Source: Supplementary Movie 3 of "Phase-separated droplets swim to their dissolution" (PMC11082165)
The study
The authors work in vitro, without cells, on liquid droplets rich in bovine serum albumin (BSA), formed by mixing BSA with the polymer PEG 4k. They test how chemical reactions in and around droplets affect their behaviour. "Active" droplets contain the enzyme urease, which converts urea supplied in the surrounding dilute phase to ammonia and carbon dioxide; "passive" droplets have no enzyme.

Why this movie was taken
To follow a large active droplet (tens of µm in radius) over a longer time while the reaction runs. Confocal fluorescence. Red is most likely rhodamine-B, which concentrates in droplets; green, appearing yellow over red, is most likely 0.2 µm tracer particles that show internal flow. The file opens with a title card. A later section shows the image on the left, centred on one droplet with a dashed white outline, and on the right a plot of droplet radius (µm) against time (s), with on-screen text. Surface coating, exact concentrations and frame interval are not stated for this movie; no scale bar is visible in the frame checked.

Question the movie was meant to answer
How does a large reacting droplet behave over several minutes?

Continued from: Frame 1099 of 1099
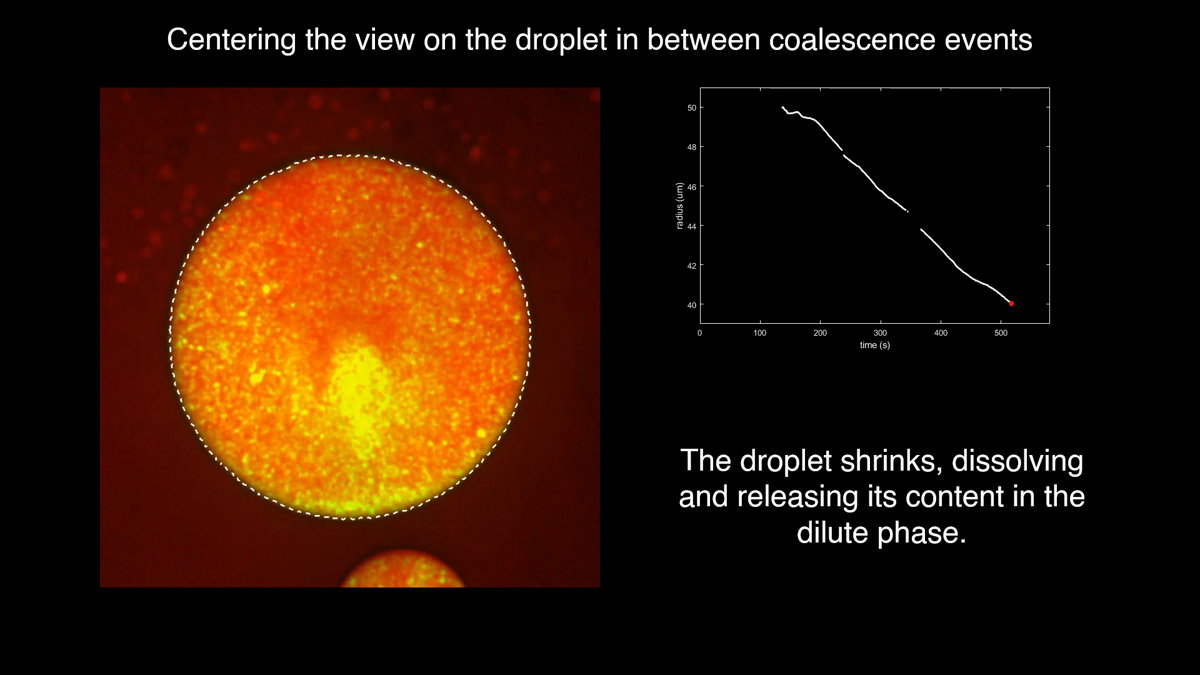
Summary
PEG drives BSA into dense droplets, and urease in them converts outside urea to ammonia and carbon dioxide. Ammonia should raise the pH, charging BSA and weakening condensation; uneven product probably drives flow. In the same system, urease raised droplet pH to 8.5–9, and interfacial tension fell at alkaline pH; both Marangoni flow and a bulk diffusiophoretic drive were proposed [PMC8560906]. Neither pH nor tension is measured here.

From 0 to 134 s, the largest droplet swam about 115 µm and fused with three neighbours, at about 80, 118 and 130 s. Later it swam at about 0.5 µm/s. Its interior circulated: forward along the axis at about 1–1.5 µm/s, back along the flanks at about 0.4 µm/s, with a tracer-poor core where the stream begins. Small protein-rich droplets appeared behind it, and those within about 40 µm moved toward it. The authors' radius stayed above 49 µm until about 190 s, then fell to 40 µm by roughly 517 s. Another neighbour then rushed in and fused at about 519 s. Propulsion nearly stalled, then partly recovered, and the radius ended near 40 µm.

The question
The movie answers this clearly for one droplet: over several minutes it swims, fuses with neighbours and loses protein. Between fusions, it stays round and rhodamine-rich while its radius falls from 50 to 40 µm, about half its volume if near-spherical (frames 712–1099). The raw view shows the same shrinkage (frames 268–616), and also shrinkage before the first fusion. Fusion hides the loss, adding about the volume expected (frames 124–262 and by frame 709).

The cause is only partly answered within this movie. The companion movies support it: passive droplets beside 100 mM urea keep their radius for 16 minutes (Movie S2), while passive droplets in strong ammonia or sodium hydroxide gradients swim toward high pH and dissolve (Movie S4). Complete dissolution isn't shown here. Brief gaps and a step accompany field moves.

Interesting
First, protein-rich droplets appear in vacated space behind the swimmer but almost never ahead (frames 124–709), then approach it at about 1 µm/s. Released BSA probably re-condenses as ammonia disperses. I'm fairly confident they form there, less so why. Labelled BSA with a ratiometric pH dye would test whether they form where pH falls.

Second, every measured droplet dissolves, but the large one's surface retreats about five times faster than that of its small neighbours (frames 361–616), opposite to ordinary Ostwald ripening. Larger reacting volumes may retain more ammonia; droplet pH does rise with radius [PMC8560906]. The contrast is clear, but the cause is a guess, and one focal plane cannot cut all sizes at their equators if they rest on the same surface. Isolated droplets of different sizes, imaged in depth, with varied urease or buffer and passive controls, would test it.

Third, a neighbour that stayed put until about 400 s already had flow inside it pointing toward the large droplet; it then approached at 0.3 µm/s by 488 s and about 3 µm/s just before fusing (frames 478–709). Overlapping product gradients and entrained flow could attract it. I'm confident of the acceleration, moderately of the mechanism. Pairing active with passive droplets, with tracers outside, would separate gradient-driven migration from entrainment.

